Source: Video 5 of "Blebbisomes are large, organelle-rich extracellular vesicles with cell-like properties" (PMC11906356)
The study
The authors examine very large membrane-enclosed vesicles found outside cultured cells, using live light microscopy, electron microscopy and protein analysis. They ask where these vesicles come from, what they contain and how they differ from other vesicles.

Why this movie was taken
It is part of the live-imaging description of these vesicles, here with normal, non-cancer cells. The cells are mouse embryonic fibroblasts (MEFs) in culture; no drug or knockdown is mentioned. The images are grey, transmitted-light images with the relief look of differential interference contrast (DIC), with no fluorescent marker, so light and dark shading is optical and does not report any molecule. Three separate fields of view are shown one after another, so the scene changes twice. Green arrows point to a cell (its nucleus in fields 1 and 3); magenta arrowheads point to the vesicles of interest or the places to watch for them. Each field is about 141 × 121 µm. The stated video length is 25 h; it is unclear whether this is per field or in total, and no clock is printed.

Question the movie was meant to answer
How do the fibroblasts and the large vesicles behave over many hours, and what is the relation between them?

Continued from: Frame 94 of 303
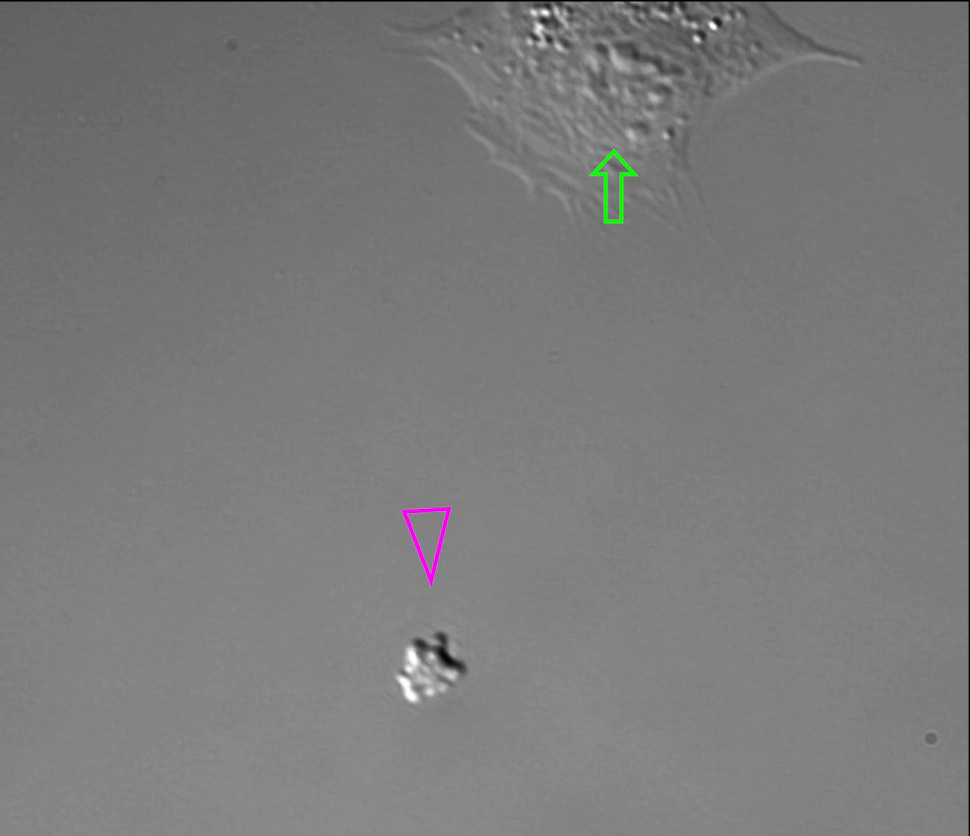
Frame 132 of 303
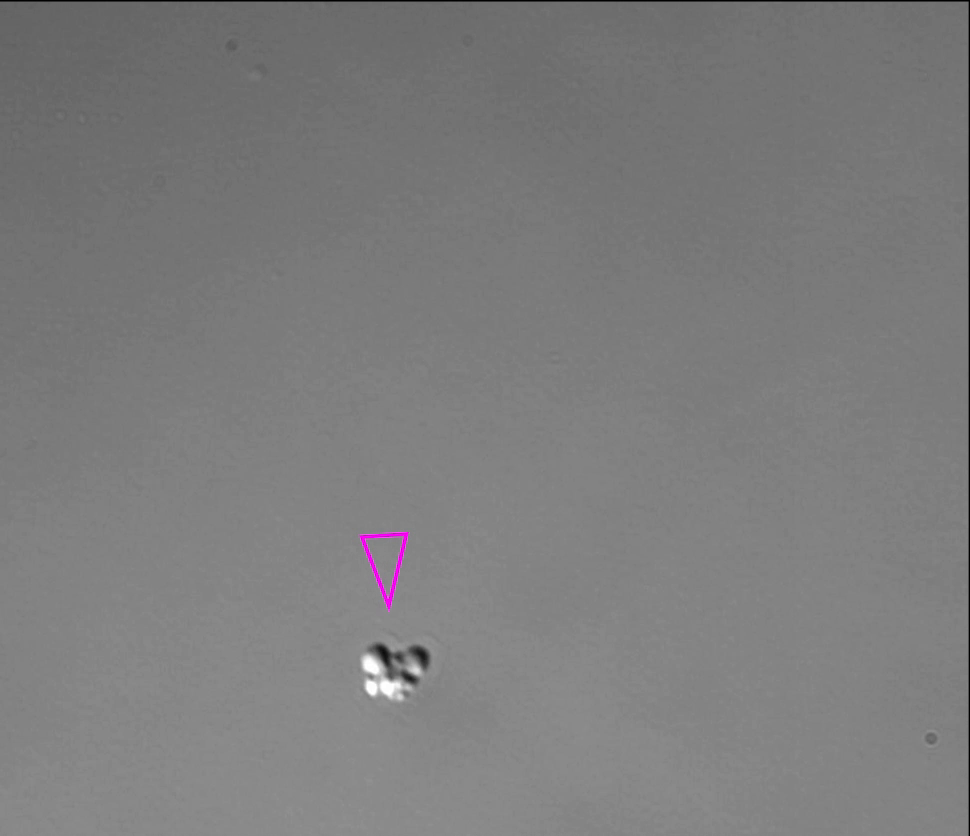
The fibroblast completes its departure, while the vesicle stays behind and remains active in shape. The trailing side first narrows into a short tail anchored by thin retraction fibres, then the tail pulls in. A broad spiky margin briefly replaces it before the whole cell leaves view, as expected of adhesions failing in turn under actomyosin tension. The cleared path carries no obvious new large vesicle, so retraction does not always shed one.

The vesicle keeps its overall size of about 9–10 µm but wanders, ending about 5 µm from where it began, with no cell near. A fixed speck on the substrate stays still, so the movement is real. The vesicle flattens, elongates, pushes out a rounded knob about 4 µm wide, compacts, then shows several smooth lobes. Changes this varied make rigid tumbling alone less likely and favour blebbing, probably through actomyosin and ATP kept inside, though a rolling cluster of vesicles or a dying-cell fragment remains possible.

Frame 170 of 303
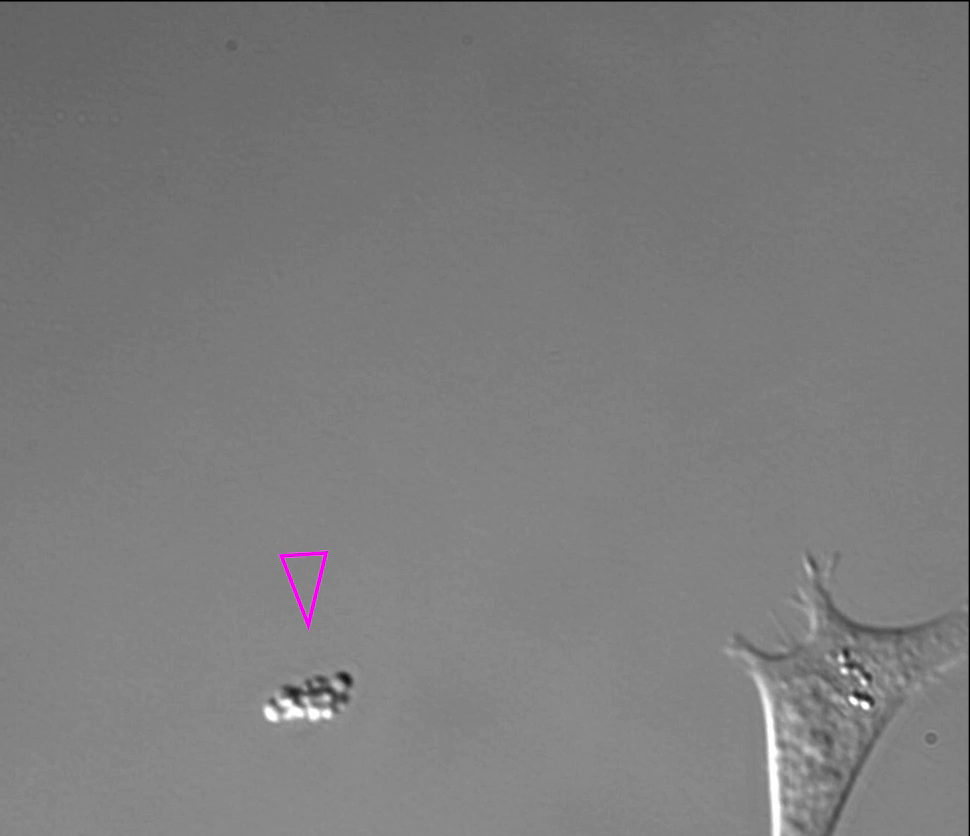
The vesicle now changes shape in a way that resembles crawling, and its centre ends about 13 µm from where it was, farther from the arriving fibroblast. It moves in two main steps. In each, one end reaches out by roughly 12 µm and the other follows less far, which neither drift nor rigid rolling easily explains. In the second step it stretches to about 21 µm, with a thin, flatter arm leading and knobs clustered at the rear, then shortens from both ends to about 13 µm. This supports a cell-like body with working actomyosin, ATP and substrate grip; my "loosely tethered" reading now looks too passive. Small lobes replace the smooth ones, consistent with continued blebbing, though DIC cannot show the contents.

A fibroblast, either the first returning or another, enters by thrusting in a spike and forked protrusions, then stalls about 55 µm away. The vesicle's first step preceded its appearance, and no contact occurs, so contact is not needed.

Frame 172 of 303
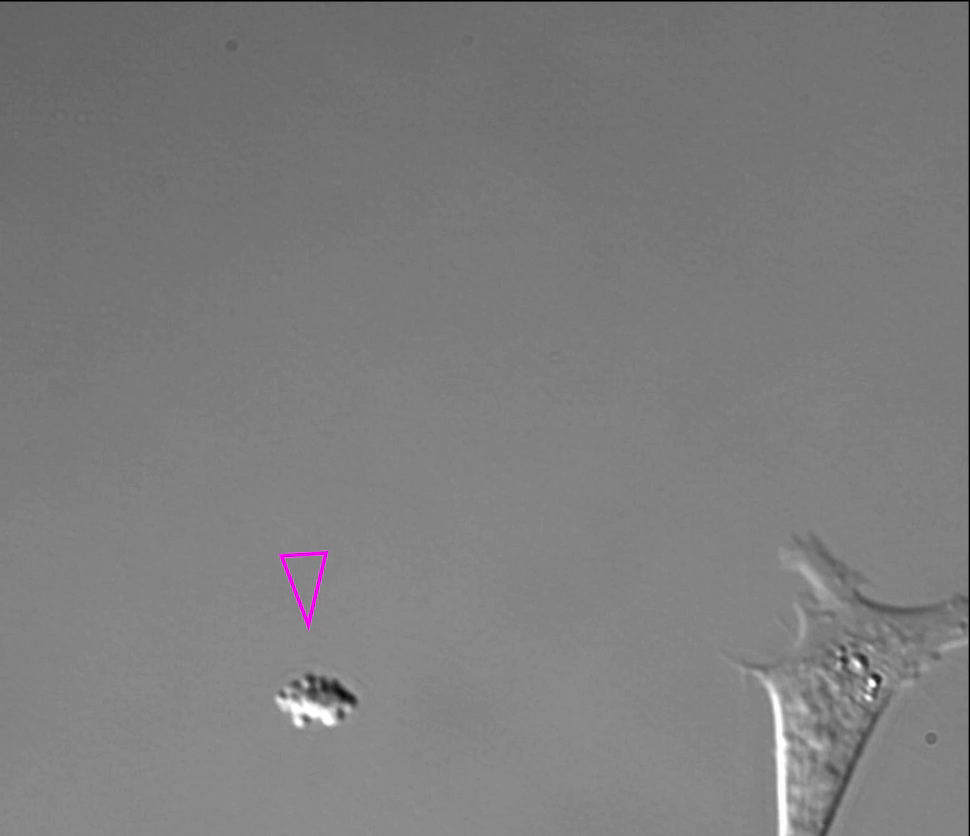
The vesicle shortens and rounds up in place, continuing the contraction that followed its last crawling-like step. The thin elongated body, about 13 µm long, first gathers into a few coarse lobes about 11 µm across, then becomes a plump oval covered in many small knobs, while its centre shifts only about 1 µm. Remodelling without net travel fits cortical tension pulling the body in and small blebs replacing large ones. A cluster repacking or tilting could look similar, and whether the volume changed cannot be judged from this optical section.

The fibroblast stays about 50–55 µm away and does not turn toward the vesicle. Its corner facing the vesicle withdraws by 2–3 µm and thins to a fibre, while the neighbouring forked protrusion forms a small ruffle and then a wider thin sheet, probably as branched actin fills in between its spikes. Its refractile granules rearrange near that protrusion, probably through motor transport or cytoplasmic flow.

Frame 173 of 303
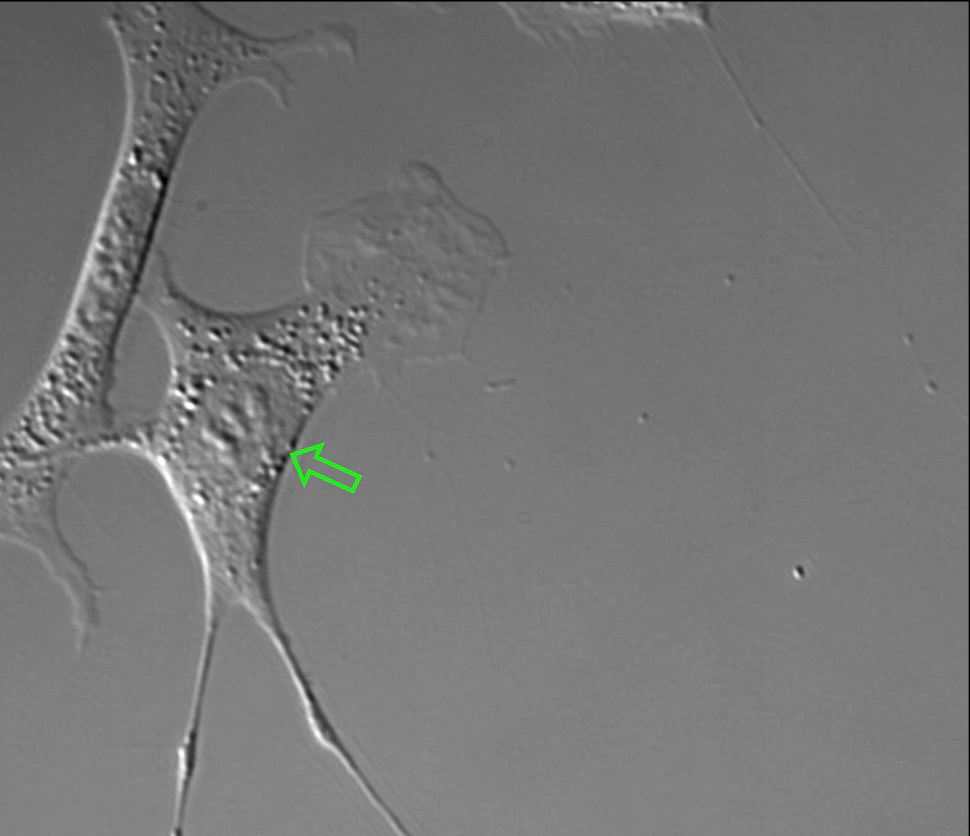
The movie now moves to a third field with different fibroblasts, so the second field's vesicle leaves the story with its origin unsettled and no contact with the fibroblast seen.

The marked fibroblast looks polarised. It spreads a thin, ruffled lamella about 30 µm across, probably filled by branched actin, and its granules crowd between that sheet and the nucleus. From the opposite end it draws out two long, taut processes, each with a swelling of about 2–4 µm, so these are probably trailing tails under actomyosin tension; one frame cannot prove direction. Thin bridges join or overlap it with a neighbouring fibroblast, so unlike the earlier cells it is not alone.

No large vesicle is marked yet, so this field may show one's origin. The tail swellings are candidate sites, given the bodies left by processes in the first field. Another fibroblast trails a fine beaded fibre over 40 µm long, with small specks near its projected line, possibly remnants, though far smaller than the vesicles of interest.

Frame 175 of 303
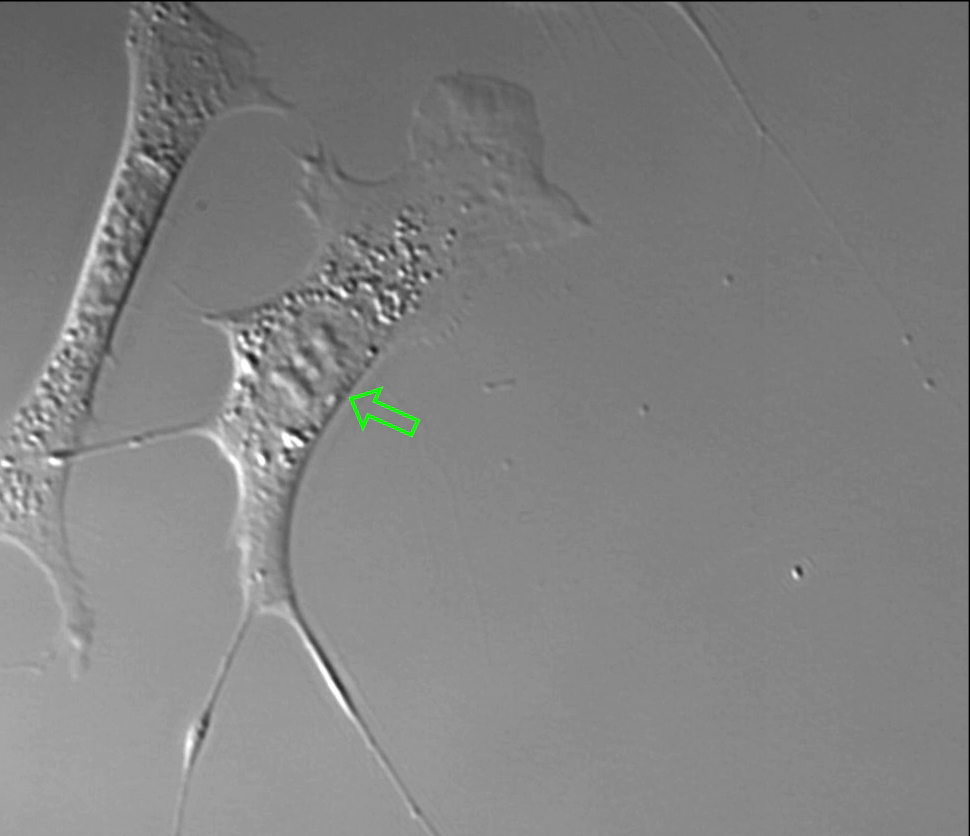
The marked fibroblast migrates lamella-first, confirming the polarity I inferred from one frame: its nucleus and the lamella's leading margin both advance about 13 µm. As the front moves on, one lamellar lobe stays nearly in place and becomes a short spiky margin, probably still gripping the substrate while the sheet behind it is pulled in.

The rear is being drawn out rather than released. The cell body narrows into a stalk, and both tails remain taut and anchored beyond view. Their swellings slip cellward by about 5 µm, and one slims into a spindle, as membrane and cytoplasm would under rising tension. No large vesicle has detached.

The cell also pulls away from its neighbour. The upper contact is lost, and the granule-filled lower bridge thins to a beaded thread about 20 µm long, ending in a compact spot on the neighbour. This thread is another possible site of shedding; whether it joins the two cytoplasms is unclear. The distant fibroblast leaves view, its long retraction fibre still attached.

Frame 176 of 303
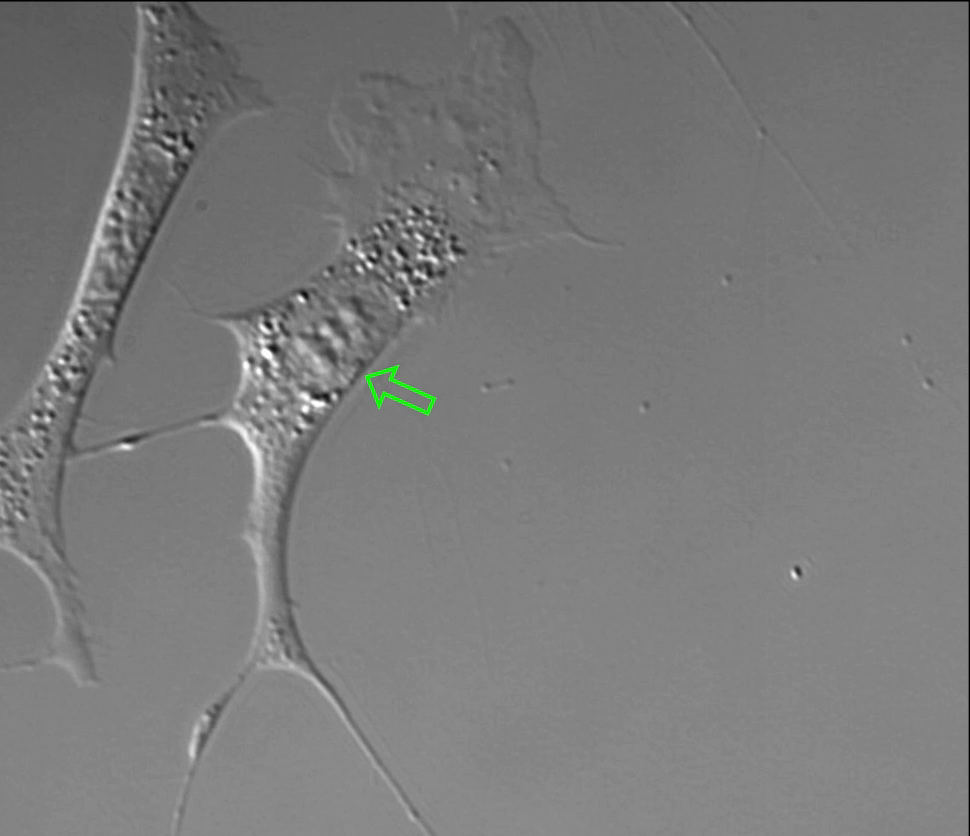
The fibroblast keeps pushing lamella-first, and its rear resists rather than letting go. The front sheet, probably driven by branched actin, sends a lobe about 8 µm farther forward and spreads over the stalled spiky margin. The nucleus follows by only about 4 µm, and granules pack in front of it.

Behind, the stalk slims from about 7 to 4–5 µm while the fork between the tails shifts about 8 µm rearward, although both tails stay taut. Their bases may be zipping together under tension, with granular cytoplasm at the junction. One tail's spindle swelling is gone without leaving a free body, so its contents were probably redistributed or drawn into the stalk; swelling does not commit a site to shedding. The other tail's swelling persists, becoming lumpier.

The bridge to the neighbour holds: its end spot disappears while a bead along it grows more prominent, perhaps as material slides inward. The distant fibroblast's retraction fibre partly fades, but small specks remain along its line, possibly remnants.

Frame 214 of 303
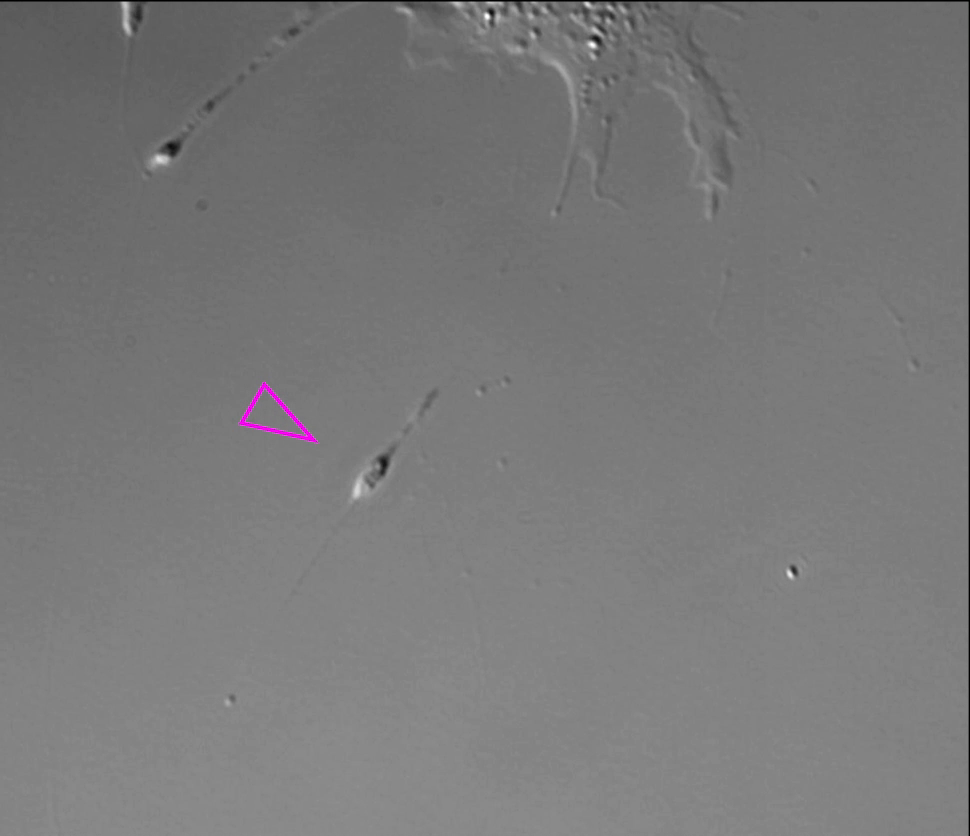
The fibroblast has left behind the rear of its own tail as a large vesicle, the clearest origin in this movie. The fork first filled with granular cytoplasm and moved rearward, merging with the tail that held, while the other tail thinned to a fibre. The remaining tip shortened to a small bead on an anchored thread, briefly touched by a thin process of the neighbour, and slid about 25 µm cellward over roughly twelve frames. As the cell migrated out of view, the shaft thinned and beaded, and a spindle swelling just cellward of the bead joined it into one body. The beaded thread to the cell was lost last, after a lamella, the parent's or another cell's, had spread over its far part. Rear adhesion against cell traction, with pearling, probably pinched the body off, and the lamella may have finished the break.

The vesicle, about 7–8 by 4 µm, keeps a beaded arm and an anchored fibre. The neighbour does much the same: its tail's far end shortens into a spindle about 13 µm long, its link to the departing cell becomes a bare thread that almost vanishes, and the body slides back along its opposite fibre to the edge of view. The cell–cell bridge broke without an obvious large body, and another process ends in a bulb but remains attached.

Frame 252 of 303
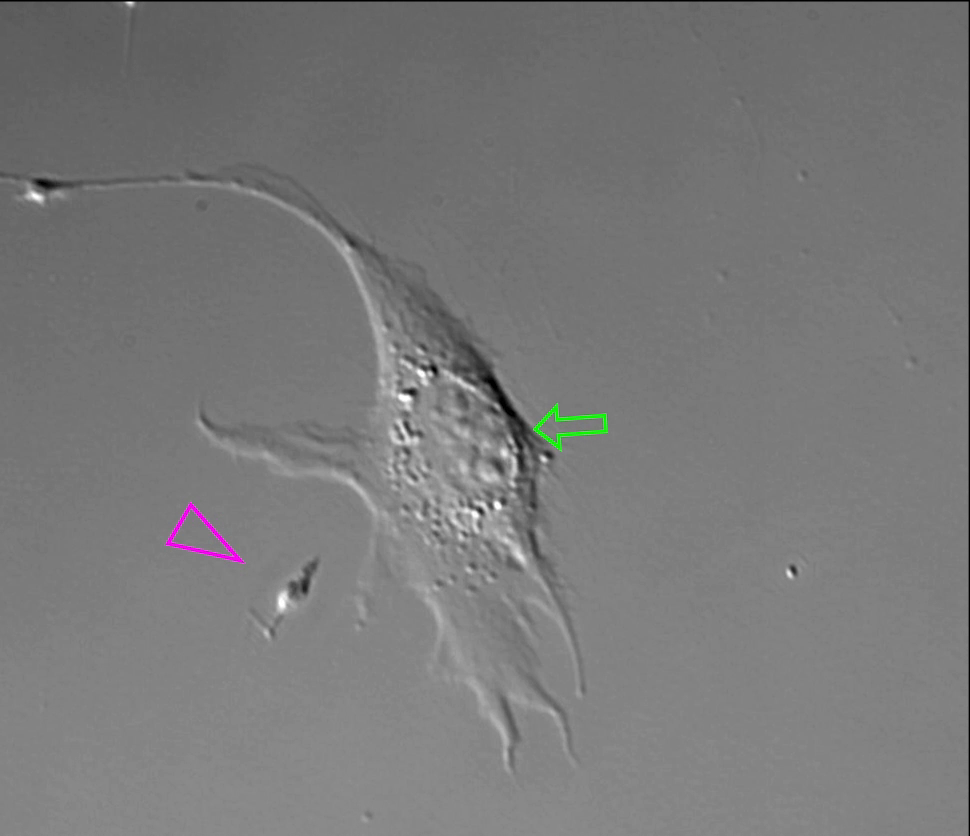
The detached vesicle now moves independently, reversing its earlier cellward slide and travelling about 20 µm back along its own retraction fibre. Its beaded arm is drawn into the body first. The vesicle then slides gradually as the fibre ahead shortens and fades almost from view, leaving a compact body. A thin, beaded process about 10–15 µm long then reappears ahead, the body advances about 5 µm more, and the process ends bent or forked. This supports true separation from its parent. Stored tension in the anchored fibre could explain the start; slow, continued travel suggests that actomyosin and substrate grip probably help, although the reappearing process could be the old fibre thickening again rather than a new protrusion.

The marked fibroblast, either the parent returning or another, moves its nucleus about 45–50 µm into the cleared area. Its lamellae compete: a broad sheet spreads to within about 10 µm of the vesicle, then collapses into a narrow process as another front advances. No contact is seen. Its bulb-ended process extends outward past the bulb, leaving it as a mid-shaft swelling, so the bulb was not a terminal shedding site.

The spindle left by the neighbour moves to and fro along its fibre at the edge of view.

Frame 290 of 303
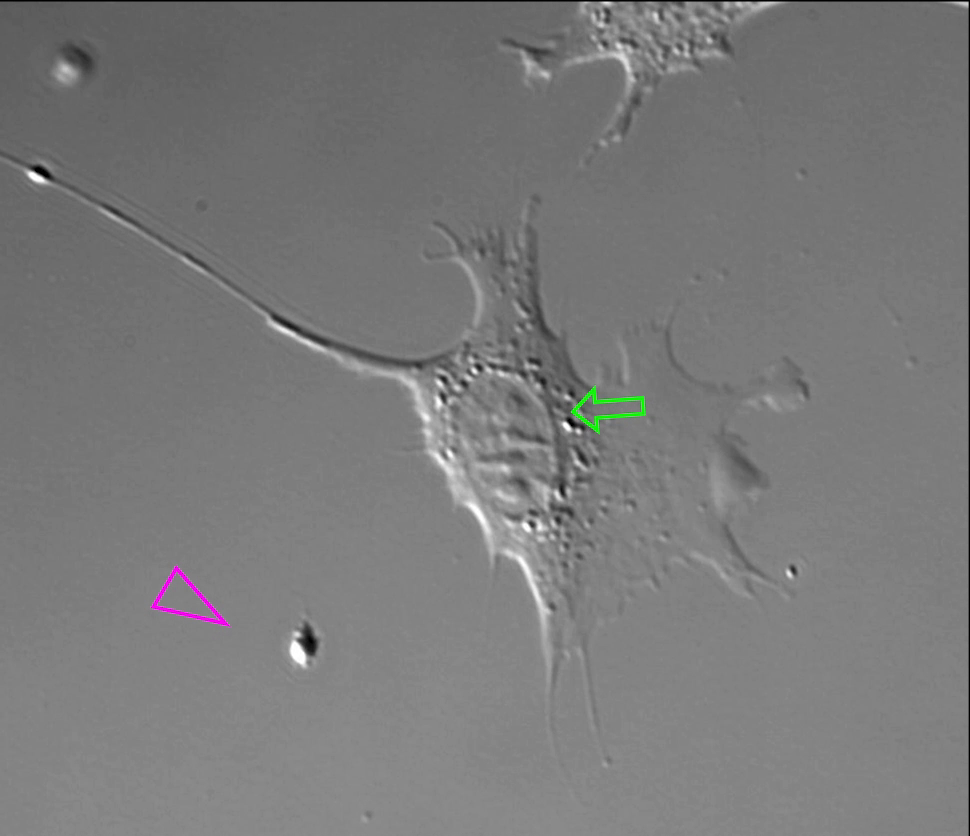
The fibroblast meets the vesicle again and leaves without taking it up. Its lamella spreads over or around the vesicle, which has rounded into a compact body, and the nucleus advances about 20 µm. The vesicle shifts about 8 µm in the same general direction, so the cell probably pushed or carried it, though its own movement could contribute. The vesicle then lies against a concave margin and, as that margin withdraws, briefly becomes lobed and elongated, as if stretched by sticky contact. Freed, it rounds up and stays nearly still, so any self-propulsion is not continuous.

The cell repolarises: a new ruffled lamella opens on the opposite side and the nucleus returns. Its long process beads, then straightens into a taut cable, still holding its swelling. Folds across the nucleus suggest altered compression.

At the edge of view, the spindle from the neighbour's tail loses its fibre, which shortens and vanishes. A few frames later a round, out-of-focus body about 6 µm wide enters at the same place and drifts. It is most likely that body freed from the substrate and rounded up, but it was briefly out of view, so its identity is not certain.

